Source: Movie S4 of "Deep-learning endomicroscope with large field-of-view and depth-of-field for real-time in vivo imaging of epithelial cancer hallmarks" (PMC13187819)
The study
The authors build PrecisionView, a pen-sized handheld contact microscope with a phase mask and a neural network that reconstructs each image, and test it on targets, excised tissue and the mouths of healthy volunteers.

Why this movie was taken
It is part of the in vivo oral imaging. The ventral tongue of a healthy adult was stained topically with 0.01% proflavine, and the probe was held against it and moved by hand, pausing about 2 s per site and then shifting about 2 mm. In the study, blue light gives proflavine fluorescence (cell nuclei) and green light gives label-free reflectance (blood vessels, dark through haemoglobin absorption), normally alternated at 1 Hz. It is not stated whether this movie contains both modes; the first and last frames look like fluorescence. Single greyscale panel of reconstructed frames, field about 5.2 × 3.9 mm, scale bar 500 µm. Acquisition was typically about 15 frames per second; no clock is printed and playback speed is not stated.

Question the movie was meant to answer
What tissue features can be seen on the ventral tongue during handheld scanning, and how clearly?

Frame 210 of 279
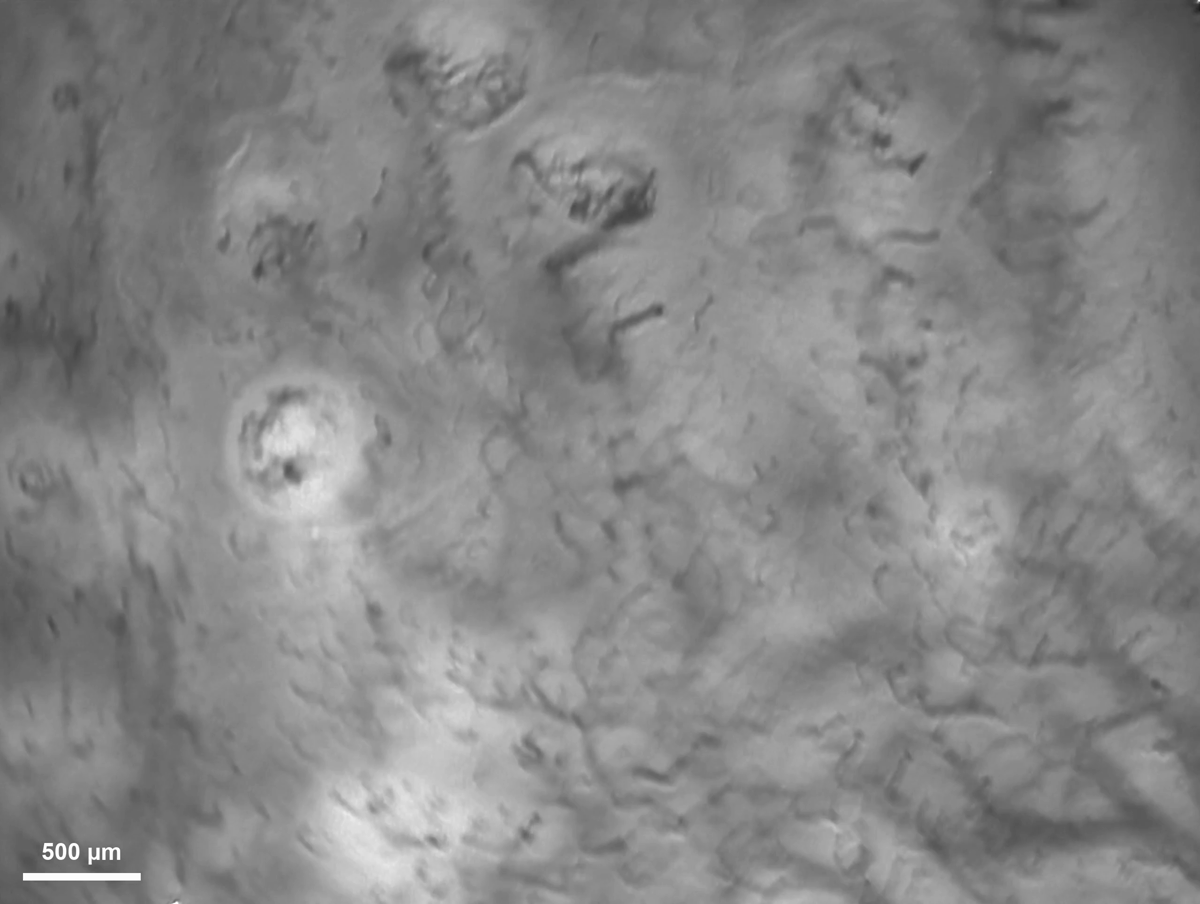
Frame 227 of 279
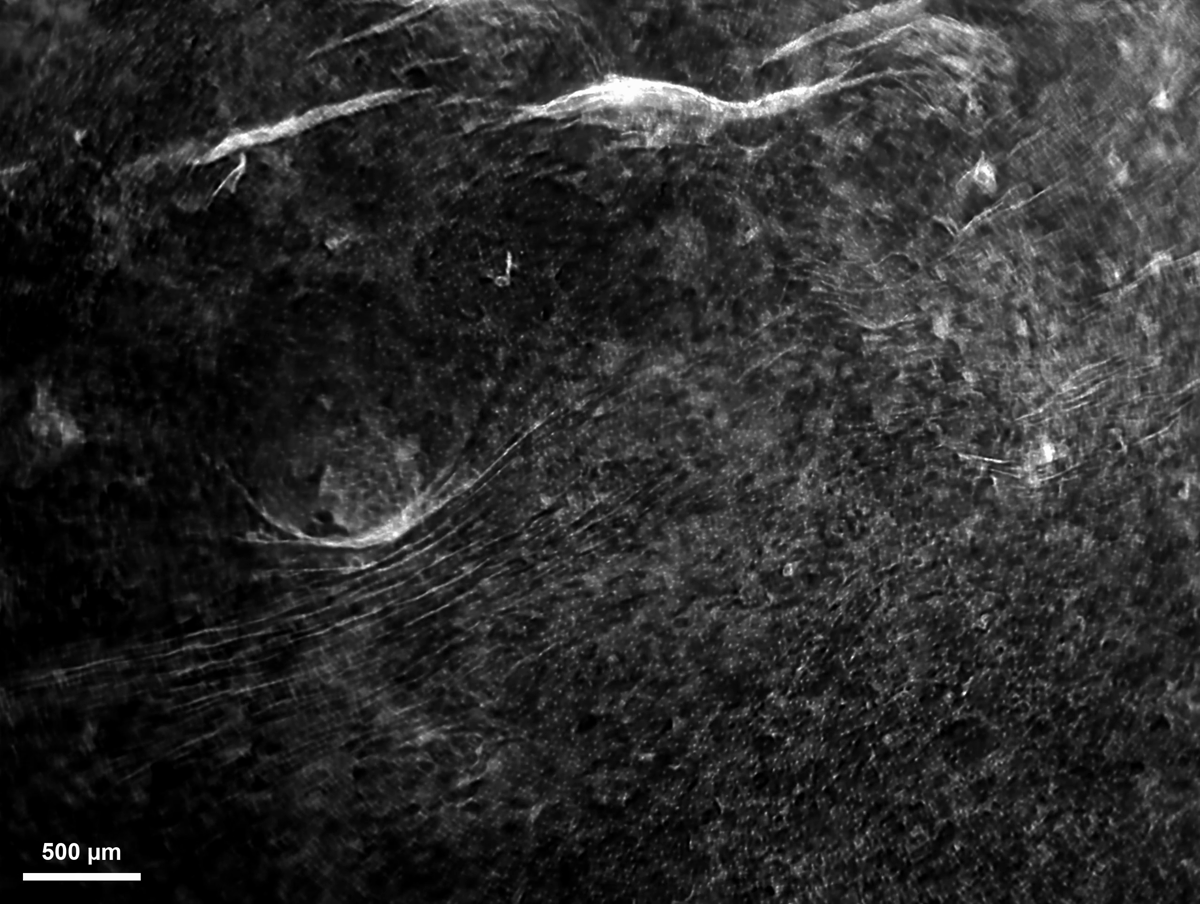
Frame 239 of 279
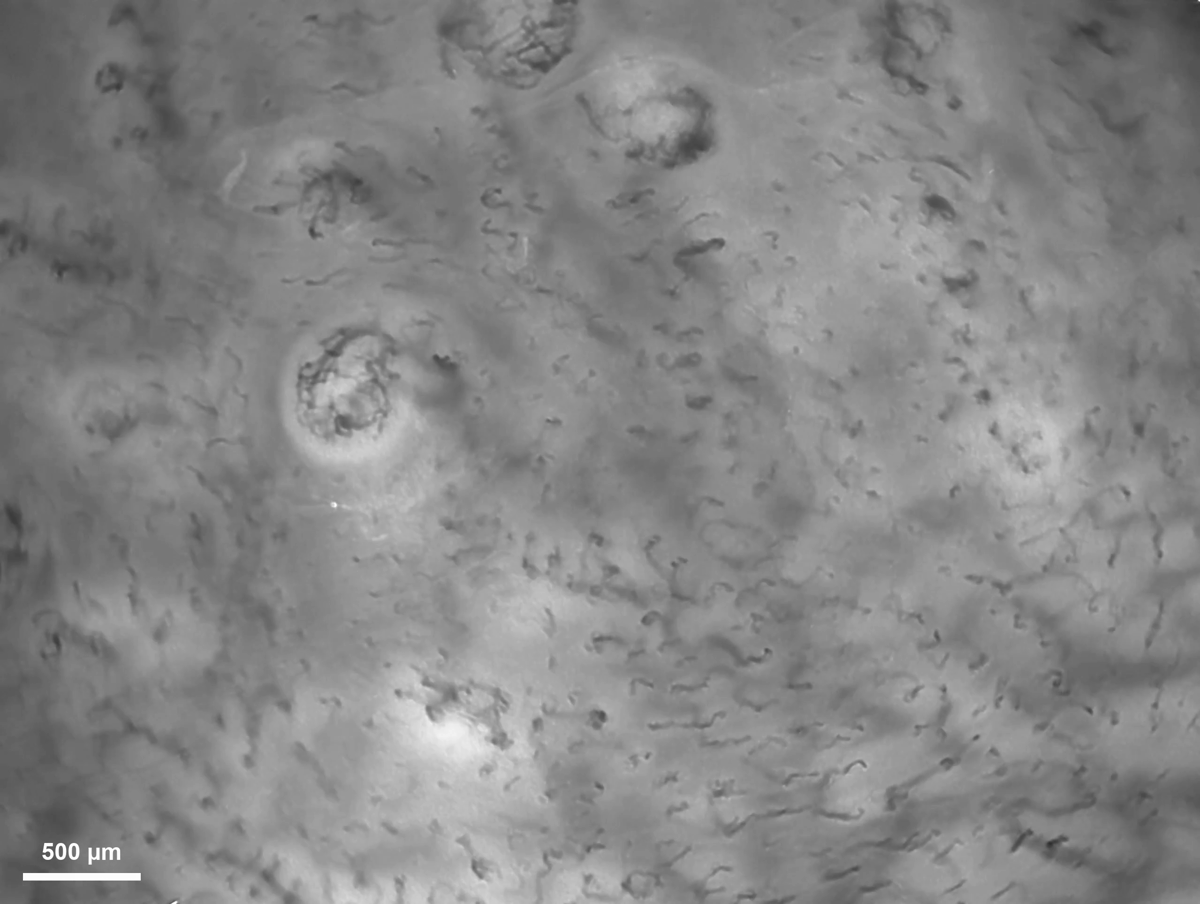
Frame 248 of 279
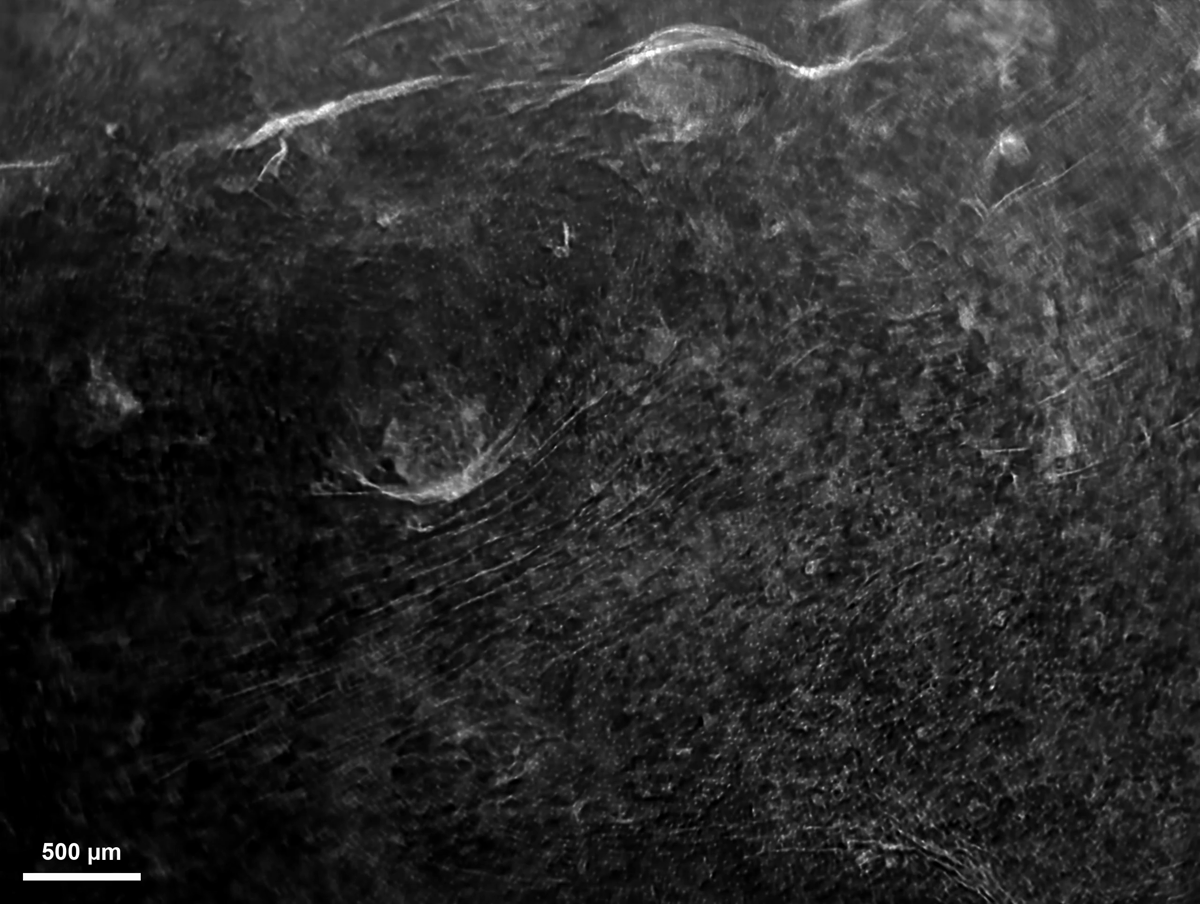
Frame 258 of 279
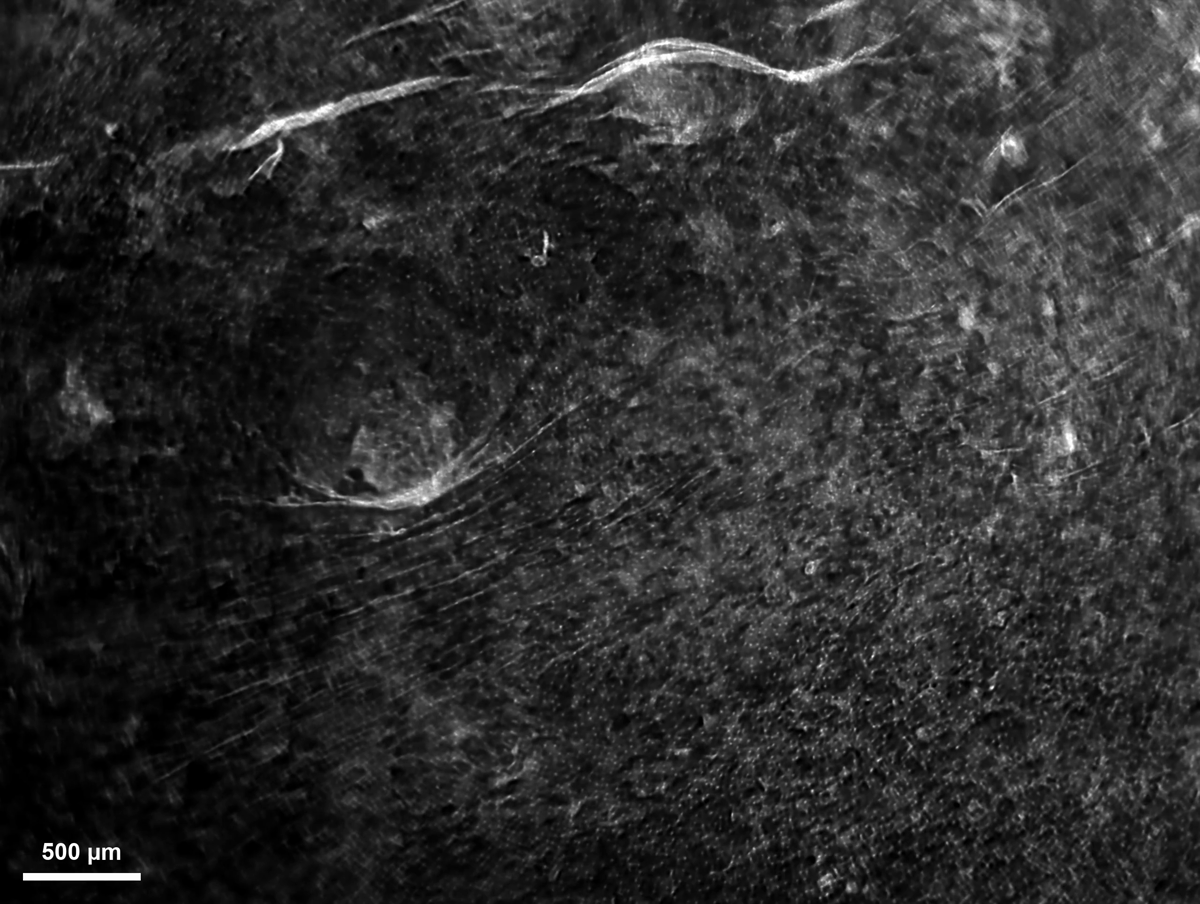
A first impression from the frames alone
Group of rounded elevations with coiled vascular tufts on mucosa labelled ventral tongue. Seen: several discrete bodies about 0.4-0.6 mm across contain coiled dark vessels. The best one has a pale collar, with separate nuclei over the neighbouring dark round area. Ordinary hairpin loops lie between them. Established: fungiform papillae belong to the dorsal and lateral tongue, while the ventral surface is generally smooth apart from the fimbriated folds. Inference: the probe has reached the tongue margin or a fimbriated fold, or ventral papilla-like elevations occur here. Repeated form and vessels make trapped bubbles unlikely.

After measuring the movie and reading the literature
Vessel-filled bumps beside smooth tongue underside, probably papillae
A scan that starts on the smooth underside of a healthy tongue runs into about six round knots of tiny vessels, most likely ordinary tongue papillae near the tongue's edge, like those in the paper's other tongue movie; the exact site was not recorded.

What could not be tested comes first: the movie has no depth image, probe position or site photograph, so height, papilla type and anatomical site are inferred.

The bodies are real. In the last quarter of Movie S4 about six knots of coiled capillaries lie among single hairpin loops. One could be measured whole, 524 by 411 um. Repetition is less complete than the first reader implied: a full pale collar is seen on one of about six, and a clear bright fluorescent edge beside two.

They belong to the tissue. In all three blocks with usable movement the tufts travelled with the mucosa, and the clearest stayed within about 10 pixels of nearby loops. Bubbles, which Movie S3 does contain, look different. Whether they stand up is less certain. A raised soft body pressed on a window should lag behind its surroundings. Mean lag was positive in 14 of 14 tuft-by-block measures, but only three exceeded twice the scatter of flat tissue, and in another comparison the second tuft ran ahead of nearby loops. The curved rims favour elevation for two tufts only.

The scan begins over wide ventral vessels whose contrast more than halves before the tufts fill the field. Part of that loss comes while the same vessels are still in view, so contact pressure or focus contributes. Movie S3 gives the useful comparison: loop-bearing mucosa with one corner tuft, followed by a field crowded with tufted papillae. Many of those are longer and more stalked. Of the four other movies, only S3 showed such tufts; sampled lip and cervix frames did not. Fig. 5 shows the same progression and a coiled tuft in the dorsal box.

The best account, at about 70%, is ordinary fungiform-type papillae near the tongue margin. The measured tuft fits published fungiform diameters, and contact endoscopy at the tongue tip has shown their looped, branching vessels. Fimbriated-fold projections, described as vascularized protrusions on the ventral tongue, remain at about 25%, and nothing here separates the two. Both came from the first reader and both are normal anatomy. Truly ventral papillae are possible but not needed.

The paper names and shows papillae on the dorsal tongue and does not remark on these. What remains is a caution for one movie: its ventral label may include the margin or a fold.

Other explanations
1. Fimbriated fold projections, about 25%: PMC10068634 describes them on ventral mucosa as vascularized protrusions with networks and capillary loops. For: fits the legend without leaving the ventral surface. Against: resemblance to the S3 border. No test here separates the two.
2. Isolated papillae on truly ventral mucosa, or a lesion, about 3%: not excluded, not needed in a healthy volunteer.
3. Bubbles over a flat plexus, about 1%: bubbles in S3 are bright-rimmed without a coherent vessel tree; tufts here move with tissue in 3 of 3 blocks with usable data.
4. Flat vascular tufts without elevation: cannot be excluded for tufts lacking rim or lag; least likely for the best one. Included in the uncertainty above.
5. Salivary duct openings, about 1%: S2 has pale rings with radial vessels around them (duct identity is my inference); here the coils lie inside.
6. Reconstruction artefact: very unlikely, as the same tuft crosses the field and is seen in mixed-mode frames.

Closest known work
Nearest: PMC2736917 (opened), contact endoscopy of human fungiform papillae at the tongue tip, with vessels classed as clear loop and wooden-branch shape. Same: tufted papillary vessels in living tongue. Differs: tip, no nuclear map.
PMC10068634 (opened): fimbriated folds as vascularized protrusions on ventral mucosa. Same: ventral protrusions with loops and networks. Differs: small field, no fluorescence; its figure was not viewed.
PMC6611804 (opened): fungiform size only.
PMC11449849 (opened): keyword search found no match.
Left as new: nothing biological; only that this ventral-labelled movie contains such tufts, unremarked by its authors.

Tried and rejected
Graded lag as proof of elevation: my first account used the single best frame (245); the controlled test passed in only 3 of 14 measures. Automatic tuft counting: it flagged many flat areas at frame 15 and fragmented tufts. Matching the S4 and S3 fields: software lacked the method; by eye no shared field. Total probe travel: not claimed, since mode switches were skipped. Early block 178-190 gave no usable tuft lag, for lack of movement.

